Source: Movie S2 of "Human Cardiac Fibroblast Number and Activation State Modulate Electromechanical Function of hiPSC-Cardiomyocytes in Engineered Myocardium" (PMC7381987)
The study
The authors cast cardiomyocytes derived from human induced pluripotent stem cells in collagen to make 3D engineered cardiac tissues, add different percentages of adult human ventricular cardiac fibroblasts, and test the tissues' contraction and electrical activity.

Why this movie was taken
It is the optical mapping example of a tissue with 5% added cardiac fibroblasts under electrical stimulation. The related figure gives 1 Hz pacing with the stimulus at the upper left corner; that this is the same recording is likely but not stated. The tissue is stained with the voltage-sensitive dye di-4-ANEPPS, and blebbistatin is added to reduce movement. Single view, no labels or clock. Fluorescence signal is shown in red on black; the paper does not explain the display colours or which direction of change means depolarisation. Recording: CMOS camera, 100 x 100 pixels, 1000 frames/s, 1 x 1 cm field, 37 °C. Playback speed and any cropping are not stated, and many movie frames are repeats.

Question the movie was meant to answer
How does the voltage signal change across the tissue over time during stimulation?

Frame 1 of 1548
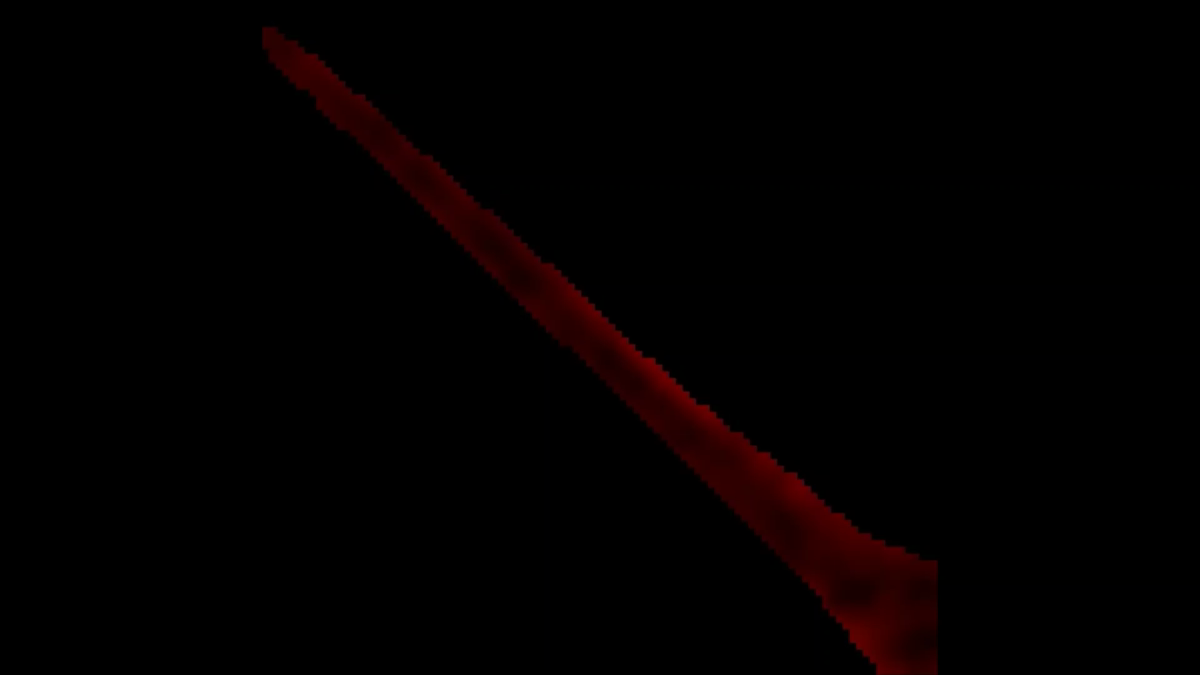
The tissue is a strip of human iPSC-derived cardiomyocytes in collagen, with 5% adult ventricular fibroblasts added; it narrows toward one end and flares at the other, probably where it spreads toward its anchor. The camera's field cuts across both ends, so neither visible end need be the true end of the tissue. In coupled cardiomyocytes, a stimulus opens sodium channels, the membrane depolarises, and current passing through gap junctions brings the next cells to threshold, so an action potential travels along the strip. Calcium current then sustains the plateau, and potassium currents repolarise the cells. Fibroblasts do not fire action potentials, but in other preparations they can load neighbouring myocytes electrically or separate them with matrix, slowing conduction. The experiment asks whether this mixture still conducts a paced beat as one tissue; if this is the 1 Hz recording in the figure, the stimulus enters at the narrow end.

Di-4-ANEPPS sits in the membrane and reports voltage, while blebbistatin blocks myosin so that the cells can fire with little contraction. The signal is now low along the whole strip, with no front dividing it, so the cells are probably at rest between beats, although one frame cannot establish the signal's polarity. The patchiness and the stronger flank probably reflect uneven dye, tissue thickness or signal processing rather than local excitation.

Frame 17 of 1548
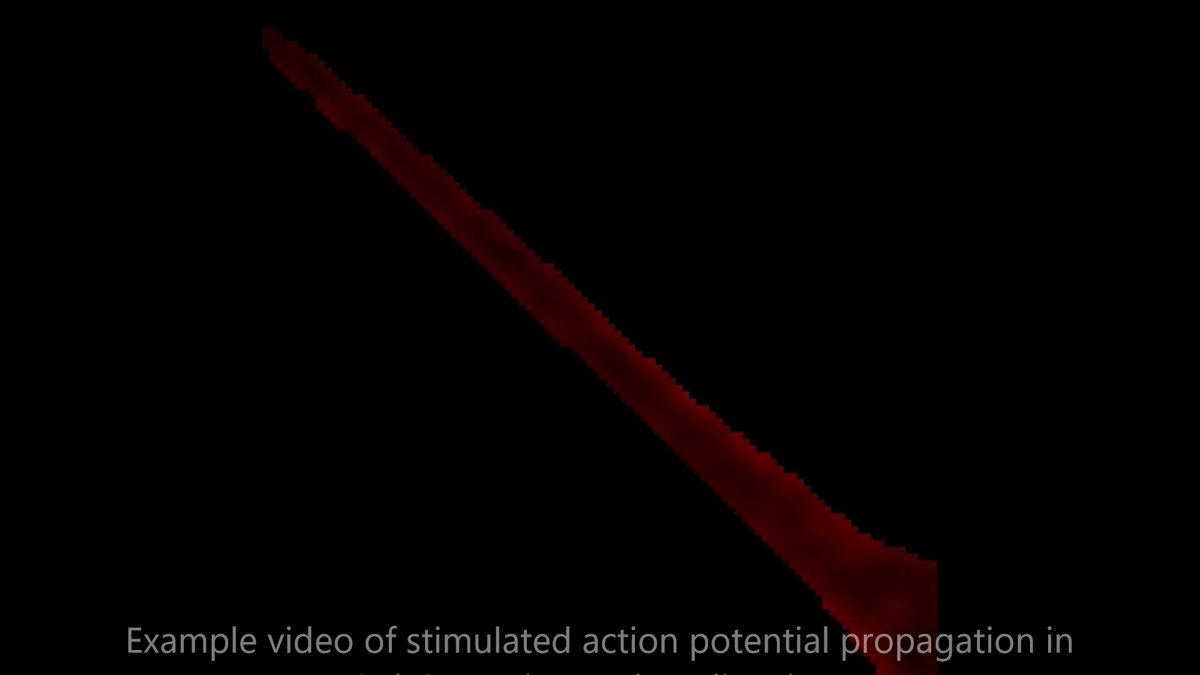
The cardiomyocytes still show no propagated action potential, so the tissue most likely remains in diastole, its membranes held near resting potential mainly by potassium conductance while sodium channels stay available for the next stimulus. The di-4-ANEPPS signal stays low along the whole strip. Small bright and dark patches come and go, especially in the flared end, but they neither spread to adjoining tissue nor follow one another along the strip as gap-junction conduction would require.

That behaviour refines the earlier reading: the shifting patches are probably recording noise smoothed over neighbouring pixels, whereas the persistently stronger flank could still reflect uneven dye, thickness or processing. The strip's outline also holds steady, which fits quiescent tissue with blebbistatin present but cannot separate the two causes. This quiet period gives a baseline; a real wavefront should exceed this flicker and advance in order from one region to the next.

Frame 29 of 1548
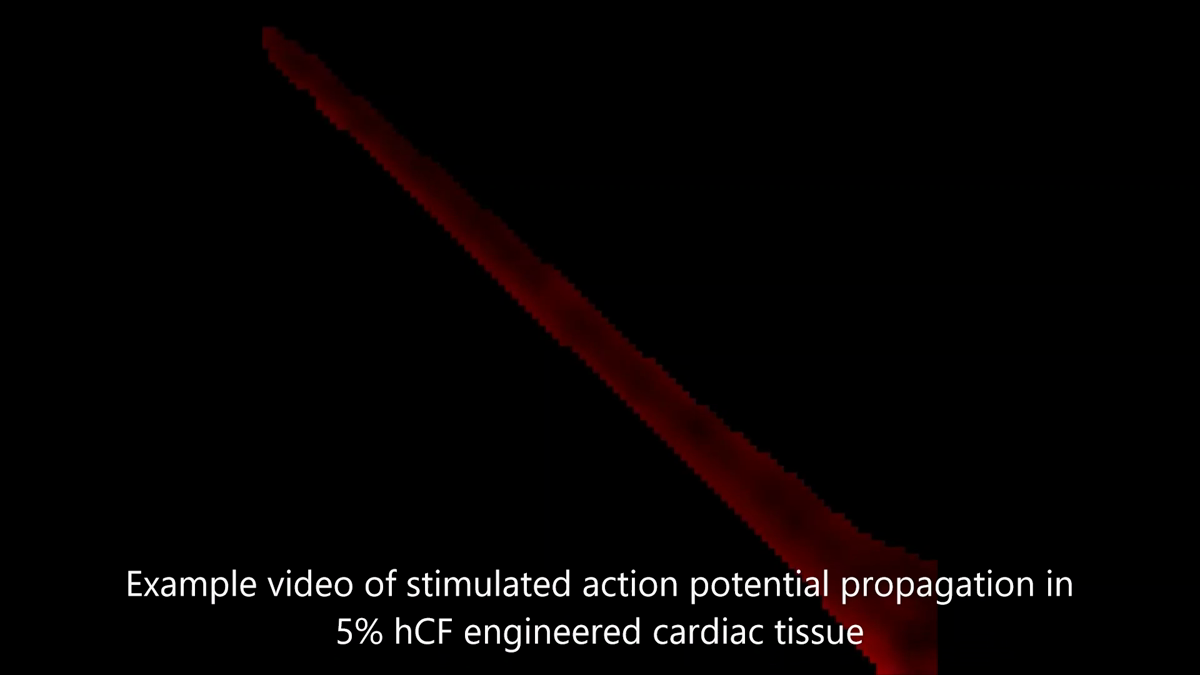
The cardiomyocytes still appear to be in diastole: no region of the strip depolarises ahead of its neighbour, and the overall di-4-ANEPPS signal stays low. What changes is the balance across the strip's width. The flank that was stronger dims while the opposite flank brightens along most of the length, reaching the edge of the flared end, and then stays that way. An action potential entering at one end should instead recruit the full width and advance lengthwise.

Opposite changes at two edges suggest that the tissue moved slightly sideways beneath fixed pixels, perhaps through bath flow, vibration or residual tension that blebbistatin did not abolish; the outline cannot show this if it is a fixed mask. Baseline drift or processing is also possible. This corrects the earlier note: the stronger flank is not persistent, so fixed differences in dye or thickness cannot alone explain it.

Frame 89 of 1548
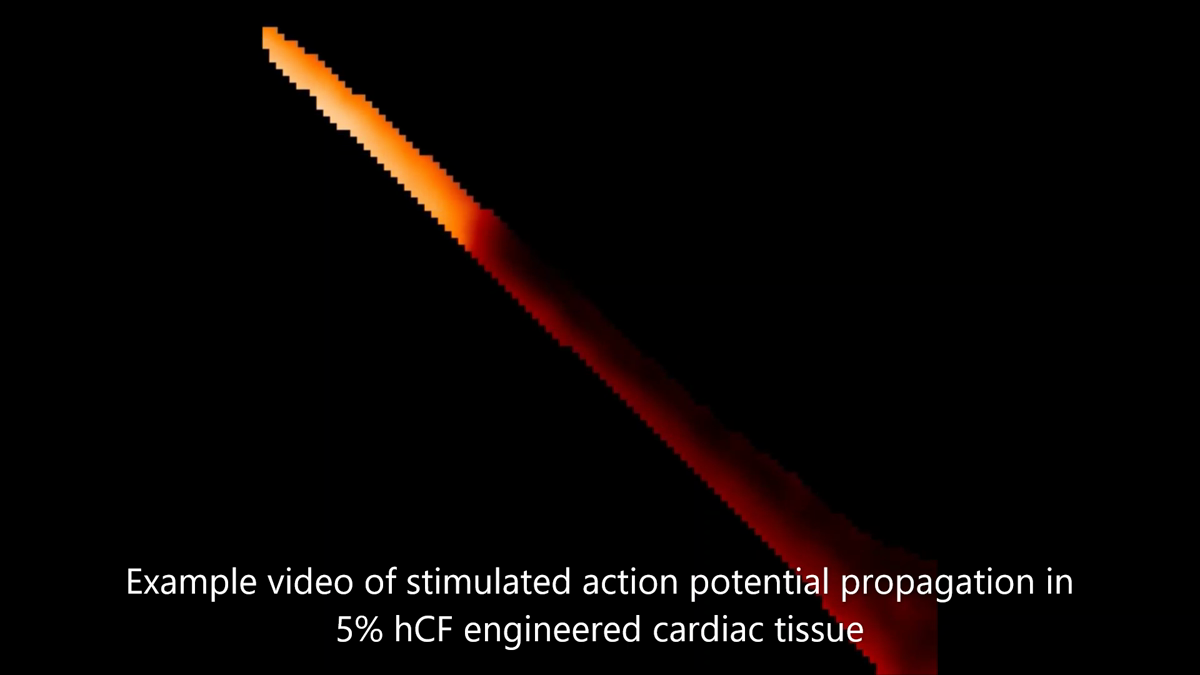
The cardiomyocytes now fire, and an action potential travels lengthwise as a single wave. The narrow tip depolarises first, and high di-4-ANEPPS signal then extends at a fairly steady pace across about a third of the visible strip. This makes a rising signal the depolarising direction. The wave is already moving when it appears at the tip, where the strip leaves the camera's field, so it fits pacing at that end but may start just out of view; no stimulus is shown.

At the front, sodium current probably drives the upstroke, with calcium current perhaps sharing the work in these immature cells, while current through gap junctions brings the next resting cells to threshold. The front spans the full width with little tilt, so this stretch is well coupled, without obvious block or detour despite the added fibroblasts. Tissue behind it stays depolarised, consistent with a calcium-supported plateau; the flared end is still resting.

The flank imbalance ahead of the wave fades and returns, so my earlier statement that it persists was wrong; fluctuating baseline or processing is more likely than a lasting sideways shift.

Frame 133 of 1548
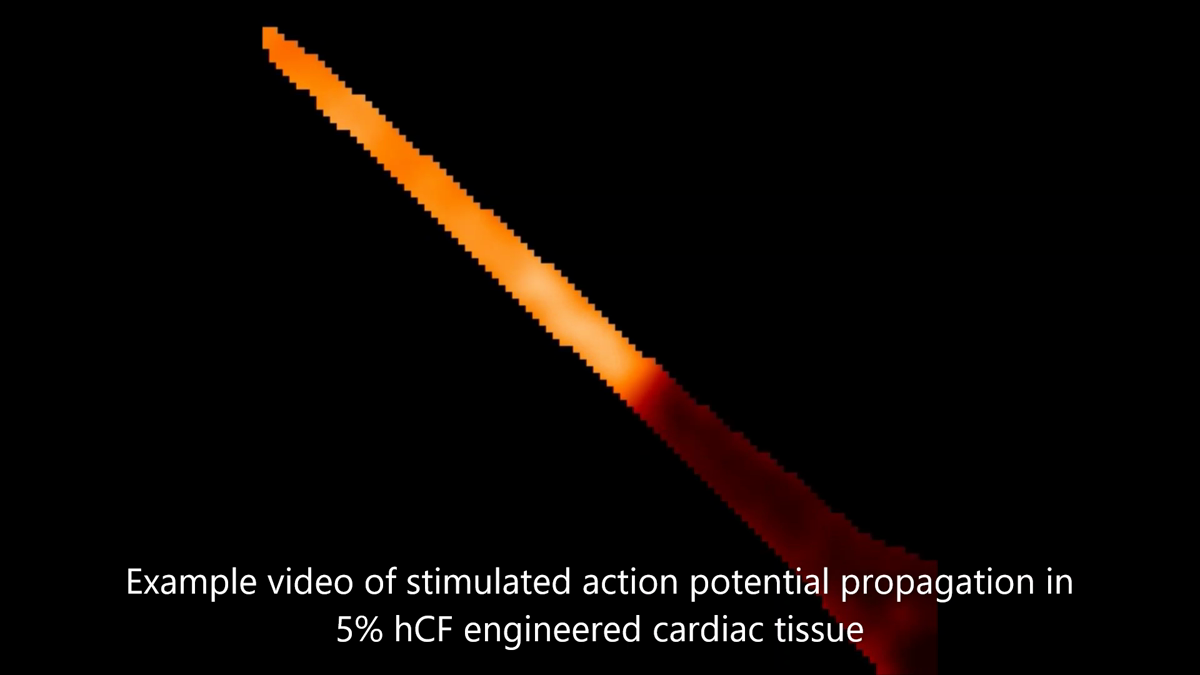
The cardiomyocytes carry the action potential past the middle of the strip, to where the tissue begins to widen. The front advances at a nearly even pace, stays narrow and spans the full width, so each newly excited segment still supplies enough gap-junction current to bring the next to threshold; no delay or block appears along this stretch despite the added fibroblasts.

Every segment already excited stays depolarised, so its sodium channels are probably largely inactivated, which would keep the wave running one way. The strongest di-4-ANEPPS signal now sits just behind the front, while the narrow tip has dimmed slightly. That could be early relaxation from the action-potential peak toward the plateau, but not full repolarisation.

The flank imbalance evens out in excited and resting tissue alike, which favours a shared baseline or processing effect over local voltage. The flared end still rests; its larger membrane load could slow the wave there.

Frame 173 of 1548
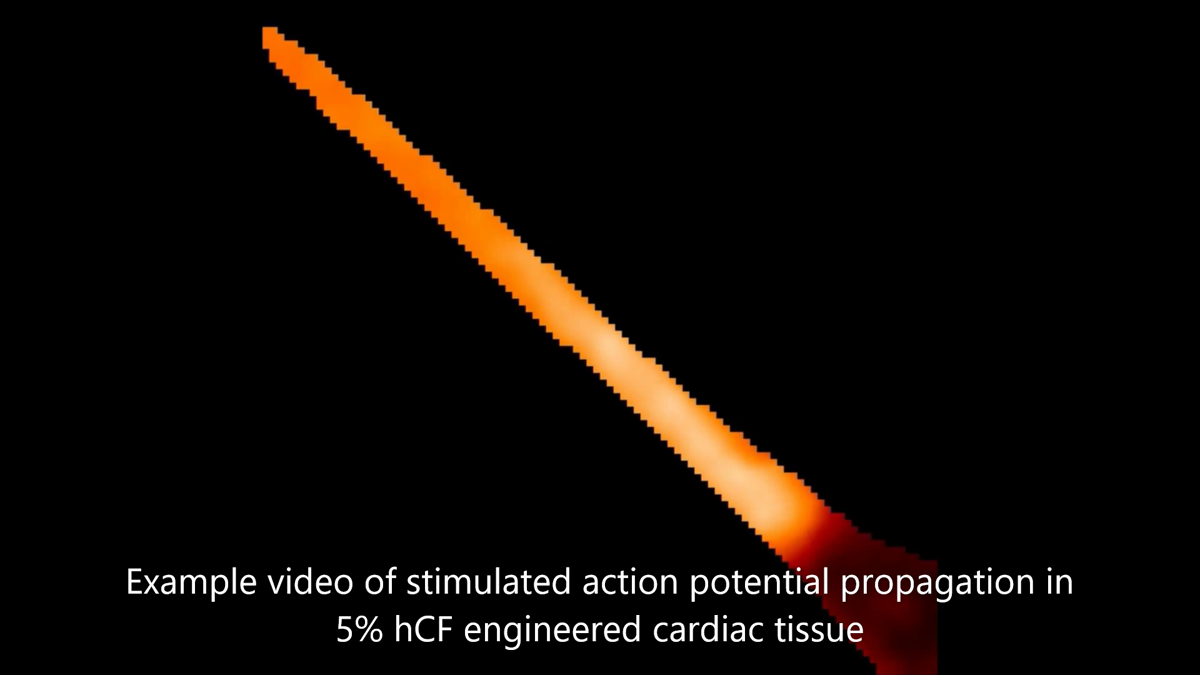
The cardiomyocytes carry the wave through the widening neck, leaving only the flared end at rest. The front keeps a nearly even pace and still spans the strip. The extra membrane load I suggested might slow it has therefore had no clear effect so far, probably because the tissue widens gradually and enough excited cells feed current through gap junctions to those ahead. The 5% fibroblasts cause no visible block here either.

Behind the front, the di-4-ANEPPS signal is highest along a long stretch from mid-strip into the neck and lower through the narrow part. Segments that were brightest just behind the earlier front have dimmed as the peak moved on, which fits early relaxation from the action-potential peak, with potassium currents probably beginning to outweigh waning inward current. Relaxation is not the whole explanation: the narrow third is now almost level although its cells fired over tens of frames, and its peak never reached that of mid-strip. Uneven optical amplitude, from tissue thickness, dye or processing, probably adds to the gradient. The tip remains well above its resting signal, so repolarisation is far from complete.

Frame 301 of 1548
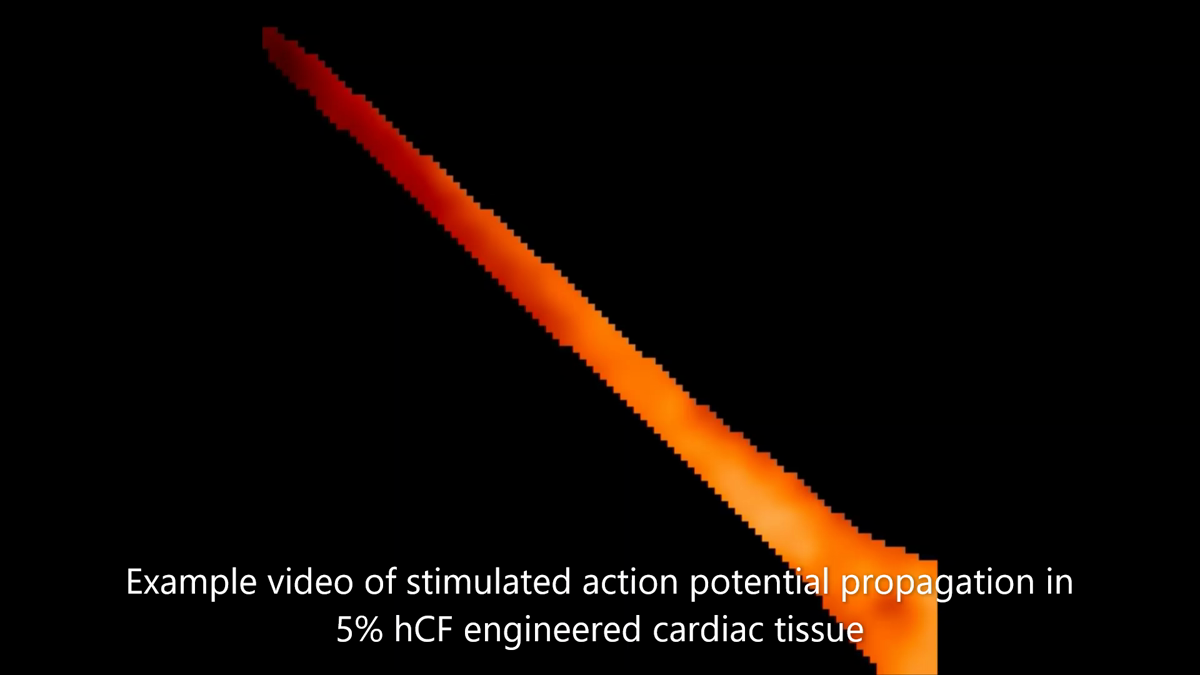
The cardiomyocytes finish conducting the beat and begin to repolarise. The front enters the flared end and slows there, to roughly half its earlier pace, while the upstroke spreads over a longer time; it is not blocked, and for a while the whole visible strip is depolarised together. The abrupt widening probably makes each excited cell feed more resting neighbours, so they take longer to reach threshold; looser or less aligned coupling near the anchor could do the same. The di-4-ANEPPS signal then falls from the narrow tip, which is now close to its resting level, while mid-strip has partly declined and the neck and flared end remain high.

Recovery thus follows activation order: cells that fired first have had longest for calcium current to inactivate and potassium currents to drive the membrane back down. Unlike the sharp upstroke, the decline is spread over about half the strip, as expected when slower channel gating sets the pace. Sodium channels near the tip are probably starting to recover, but the tissue ahead is still refractory.

One flank looks more repolarised in the narrow half, but the flank imbalance also swings in strength during this interval, so true transverse differences in recovery cannot be inferred.

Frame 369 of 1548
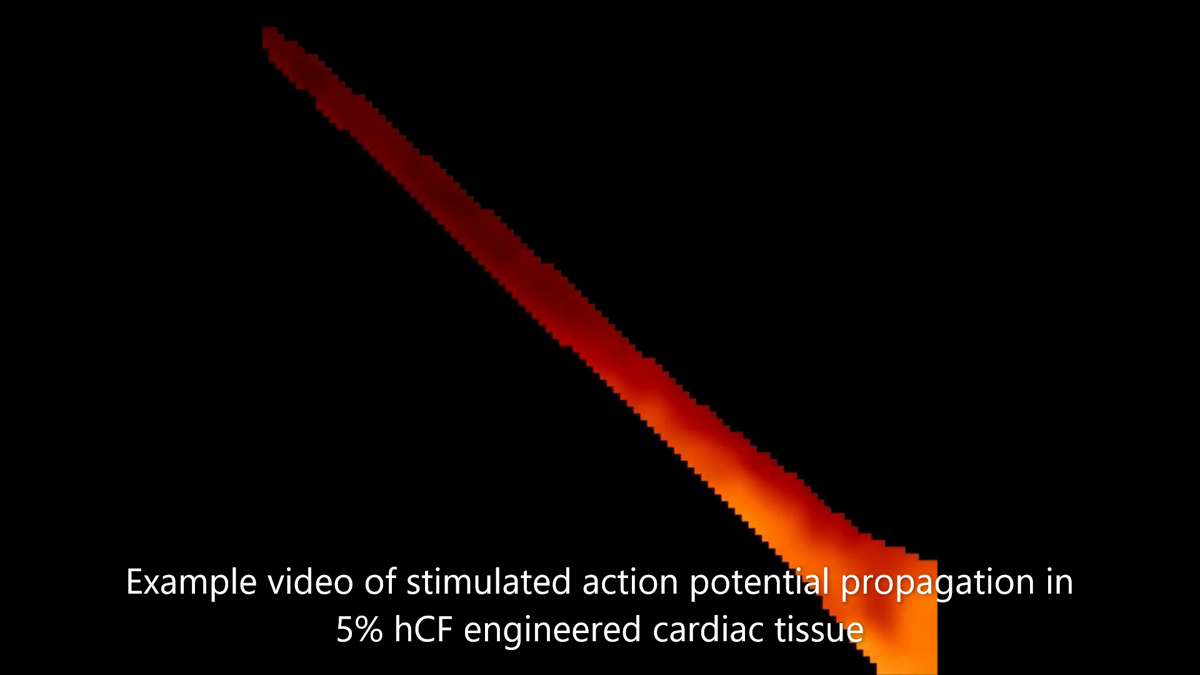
The cardiomyocytes repolarise progressively along the strip: the narrow half has returned close to its resting di-4-ANEPPS signal, while the flared end and part of the neck remain depolarised. The recovery boundary moves from the narrow half past mid-strip at roughly the pace of the earlier activation front. Action potential duration is therefore probably similar along this stretch, with recovery order set mainly by when each segment fired.

This is not a second regenerative wave. Each cell probably repolarises as its own calcium current wanes and potassium currents dominate, while gap-junction current evens out voltage between neighbours and helps keep the transition broad. Sodium channels in the narrow half are probably regaining availability, but no new upstroke appears there.

The side that seemed to recover late now looks further repolarised through the neck, while the opposite flank stays high. This reversal again argues against a fixed transverse difference in recovery; drifting baseline or residual motion remains more likely.

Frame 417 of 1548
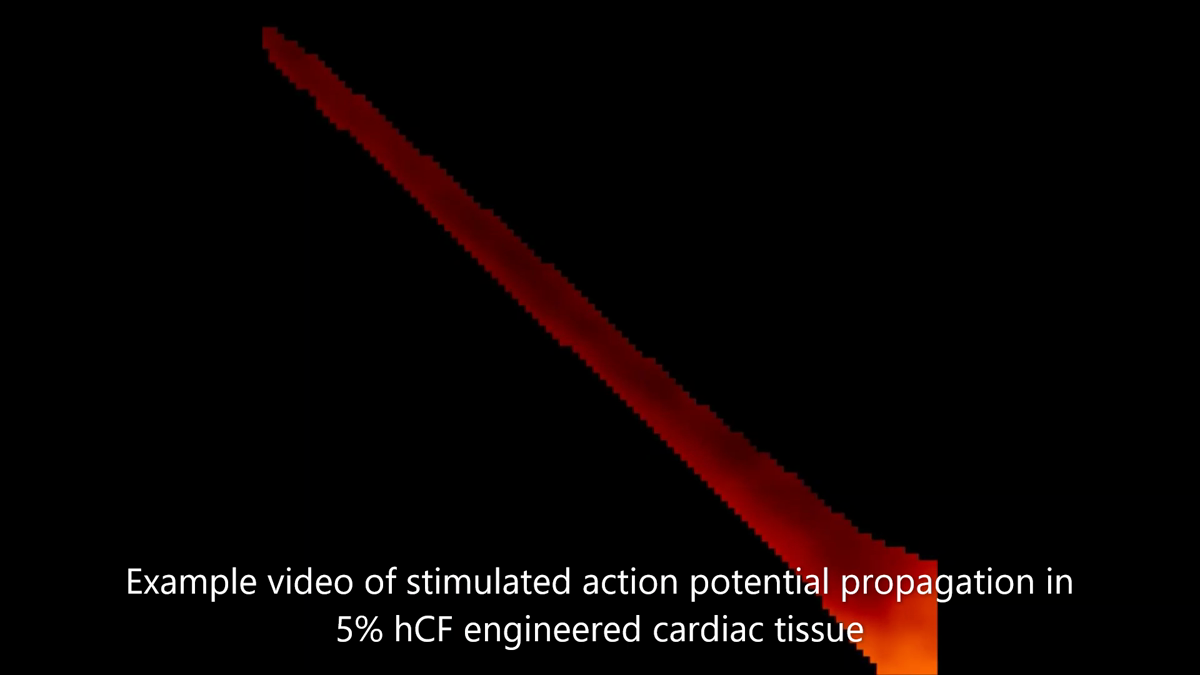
The cardiomyocytes repolarise through the neck, leaving only the far part of the flared end clearly depolarised. The recovery boundary crosses the neck about twice as fast as the excitation front did, so the action potentials there are shorter, by roughly a tenth, than those in the narrow half. Activation order therefore no longer sets the timing alone; a different balance of calcium and potassium current is possible, and so is repolarising current drawn through gap junctions by the recovered cells behind.

The neck's di-4-ANEPPS signal falls steeply at first and then more slowly toward the resting level. That tapering fits potassium currents, probably inward rectifier current late on, whose driving force shrinks as the membrane nears the potassium equilibrium potential.

The last-activated cells are again the last to recover, but the far flared end fades only slightly while the neck loses most of its signal. Action potentials could be longer there, or residual motion and processing near the anchor could hold the signal up. A local fibroblast effect cannot be judged, because fibroblasts are not labelled.

The neck's flank difference nearly disappears and then returns weakly. The recovered narrow half stays quiet, with no re-entry from the lingering depolarised end and no new paced beat.

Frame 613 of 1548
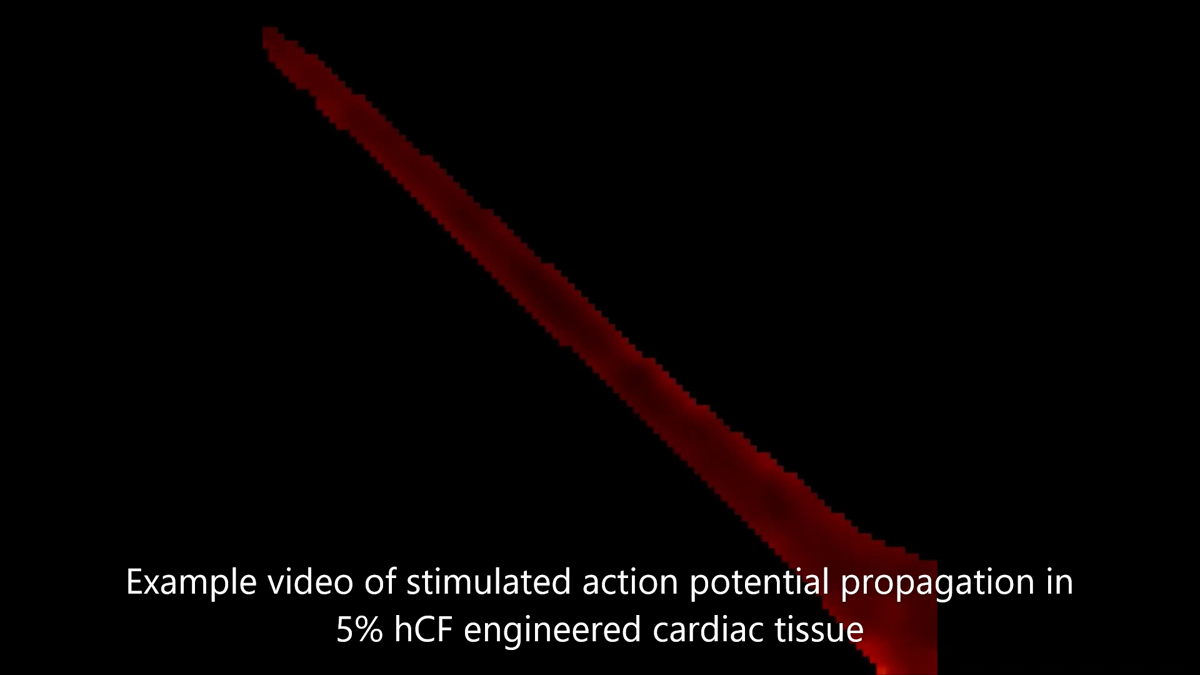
The last cardiomyocytes to fire, in the flared end, finish repolarising, and the whole strip returns to diastole. Their di-4-ANEPPS signal drops early in the interval, then tapers to the low level of the neck. As in the neck, potassium currents probably drive this fall and weaken as the membrane nears rest. The full recovery makes a sustained motion or processing artefact near the anchor, which I raised earlier, less likely. Late activation explains only about half of the lag behind the neck: the flared end fired about 40 frames later but recovered about 80 frames later, so its action potentials look longer as well.

For the rest of the interval no front appears, so the beat ends without re-entry, an afterdepolarisation large enough to propagate, or spontaneous firing. Sodium channels are probably recovering along the strip, readying it for another stimulus. The flank imbalance keeps shifting in resting tissue, further supporting a baseline or motion effect. A small bright patch at the far edge of the flared end has not spread, so it cannot yet be distinguished from flicker.

